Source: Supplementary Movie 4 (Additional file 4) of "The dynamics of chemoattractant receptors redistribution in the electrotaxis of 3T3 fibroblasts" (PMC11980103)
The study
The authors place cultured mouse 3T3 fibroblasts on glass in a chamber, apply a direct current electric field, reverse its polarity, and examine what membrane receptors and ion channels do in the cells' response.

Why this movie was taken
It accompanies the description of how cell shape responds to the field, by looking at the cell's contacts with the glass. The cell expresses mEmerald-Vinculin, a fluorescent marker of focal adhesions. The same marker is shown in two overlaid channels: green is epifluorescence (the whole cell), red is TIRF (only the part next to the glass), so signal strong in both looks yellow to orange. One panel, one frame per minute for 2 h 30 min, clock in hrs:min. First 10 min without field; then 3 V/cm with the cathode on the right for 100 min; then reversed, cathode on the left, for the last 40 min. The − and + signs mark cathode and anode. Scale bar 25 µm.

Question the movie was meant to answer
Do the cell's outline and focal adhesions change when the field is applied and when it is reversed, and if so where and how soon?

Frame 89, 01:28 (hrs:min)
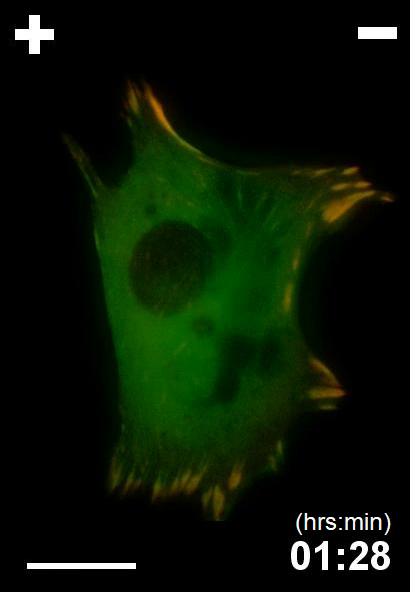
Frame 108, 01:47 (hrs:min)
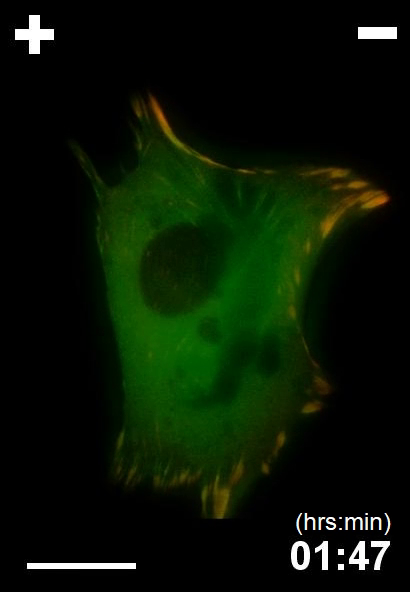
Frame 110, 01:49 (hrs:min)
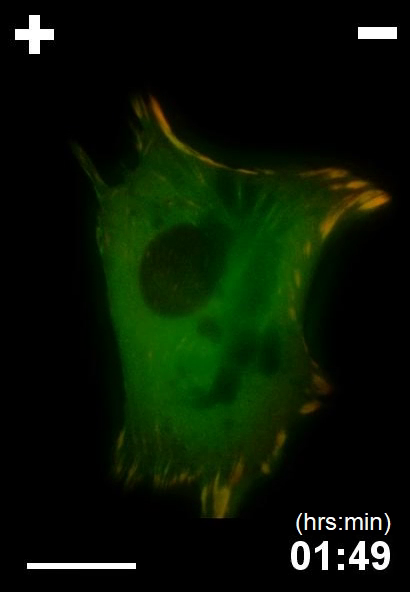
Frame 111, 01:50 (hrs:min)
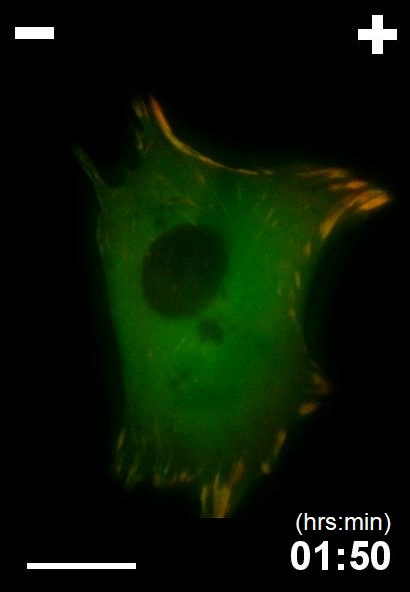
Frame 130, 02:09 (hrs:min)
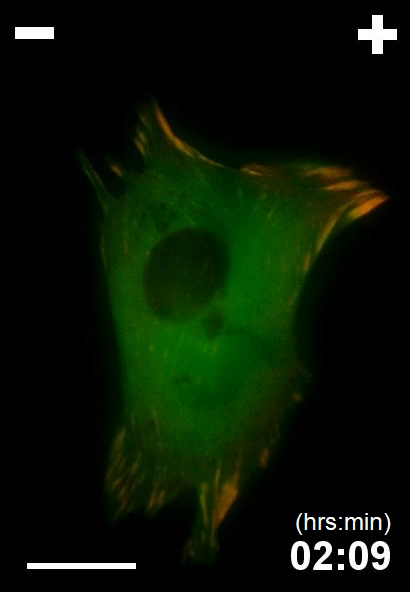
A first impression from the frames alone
Vinculin-poor pockets fill within one minute at field reversal. Seen: large vinculin-poor areas that had persisted for tens of minutes are filled in the first frame after the polarity switch. The shadow attached to the nucleus vanishes and the radial troughs near the upper corner blur out. Outline and edge adhesions barely change. My earlier notes put this at about four times any other minute-to-minute interior change, with near-glass signal also rising over part of the area. Inference: cytoplasm rapidly refilled thin or lifted regions. Possible drivers are fluid pockets under the cell held open by electro-osmotic or pressure effects of the field and collapsing at the switch, a fast contractility or volume change, or a mechanical or focus disturbance at switching. Adhesion and outline responses come 7-10 min later, so this could be the earliest physical response to reversal, or an artefact of it.

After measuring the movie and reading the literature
Cell interior shifts within a minute of field reversal
In one fibroblast, in the first frame after the electric field was reversed, dark gaps inside the cell filled in and its contents and nucleus shifted over half a micrometre towards the new positive side while its outline stayed put; a smaller shift, also towards the positive side, came when the field was first marked on.

First, the limits. This is one vinculin cell with one onset and one reversal. There is no height image, sham switch or second reversal, and none can be made from these files. Where replication could be tested it mostly failed: 0 of 3 LifeAct switches show the epi shift, and 1 of 1 GFP reversal shows it weakly, depending on the mask.

What is seen is clear. The cell had vinculin-poor regions between nucleus and cathodal edge; they were gone in the first frame after reversal. Interior change at that step is 3.5 times the next largest of 149. The main region, about 388 square micrometres, brightens from 52 to 74 and stays. Area changes by 0.2% and total signal by 0.07% while the new-cathode side dims by 12%, so signal was moved, not gained. The nucleus steps 0.58 micrometres towards the new anode, its largest step.

Near the glass, the right outer quarter rises 53% and the left falls 14%. In the frame where field symbols first appear, with opposite polarity to the later field, the right quarter falls 15% and the left rises 6% briefly. The centroid steps of these two frames rank first and second in the movie after removal of prior drift, both towards the anode. The onset step is a third the size.

A focus artefact is unlikely: blur and gain fail, adhesions remain, alignment holds, and the two sides change oppositely. A jolt from the manual wire swap is harder to dismiss. The interior was already drifting right before reversal, and dark areas returned on the same side 20-40 min later without another switch. Those facts fit release of an unstable state as well as a steady force.

The mechanism is untested. Electro-osmotic pressure in the cleft under the cell predicts the signs but not the slow opening or the return. Ion-driven volume change is an alternative: anodal expansion with cathodal shrinkage is reported in breast cancer cells. That is the nearest known result I opened; the one-frame timing, near-glass change and pocket filling are what remain new.

Figures 3, 4 and 7 of the source do not show this cell. The mean area curves in Fig. 3c,d dip slightly on the cathode side at first, a compatible but small hint. Seconds-resolved height imaging with sham switches, repeated reversals and poly-lysine glass would decide.

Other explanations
1. Focus or TIRF-angle step: for, coincides with the switch; against, blur and gain fail, adhesions and alignment hold, left and right TIRF change oppositely at both switches, state persists. About 5%.
2. Jolt, current interruption or flow pulse at the manual wire swap, collapsing metastable pockets whatever the polarity: for, one reversal only, drift beforehand, same-side reopening, LifeAct null; against, mirror-signed smaller step at onset. Untested without sham. About 25%.
3. Fast active response (calcium, myosin, ion-driven volume change at the poles): for, anodal expansion and cathodal shrinkage are reported in another cell type, and the state relaxes; against, complete in one frame, outline fixed, total constant. About 25% as the driver; not separable from the main explanation here.
4. Electrophoresis of soluble vinculin: under 5%, because the nucleus moves too and the cell interior is shielded (established knowledge).
5. Organelles or vacuoles leaving the plane: under 5%; does not explain TIRF gain on one side with loss on the other.

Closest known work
Nearest opened: PMC12955868 (passages). MDA-MB-231 cells at 400 mV/mm: volume expands at the anode-facing edge and shrinks at the cathode-facing edge through TMEM16A and SK channels. Same direction of asymmetry; differs in cell type, anodal migration, about 15 min readouts, no reversal found, no TIRF or pockets. Left as new: a one-frame shift at a polarity switch, with near-glass changes, conserved total and pocket filling, in one cell.
PMC11980103 (source, opened in part): same cells and field; 1-2 min outline response and electro-osmosis near glass proposed for receptors; interior not described.
Abstract or opening only, not opened: PMC10997591 (electric inflation of hollow organoids; tissue lumens), PMC13008352 (intracellular pressure gradients; no electric field), PMC8942472 (cortical waves in electric fields).
All ten searches found no report of pocket collapse or underside lifting of adherent cells by a field; they cover titles and abstracts of open papers only.

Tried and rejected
Refocus, blur, gain or image shift as cause. Change of total fluorescence. Field jumps at 24 and 122 as equivalents. Prior drift as the whole explanation: the step survives detrending at three mask settings. LifeAct and GFP as replication: LifeAct epi null after detrending, GFP weak and mask-dependent; LifeAct's large steps at 47-50 show the measure can see big changes in that cell. Dark-pixel count and thresholded TIRF centroid were uninformative or unstable. Ranks 1 and 2 falling on both switches has chance 9e-5 if preset, but the centroid measure was chosen after seeing the event, so this overstates the evidence. Field symbols first appear at frame 13, not 11, so onset is uncertain by about 2 min.

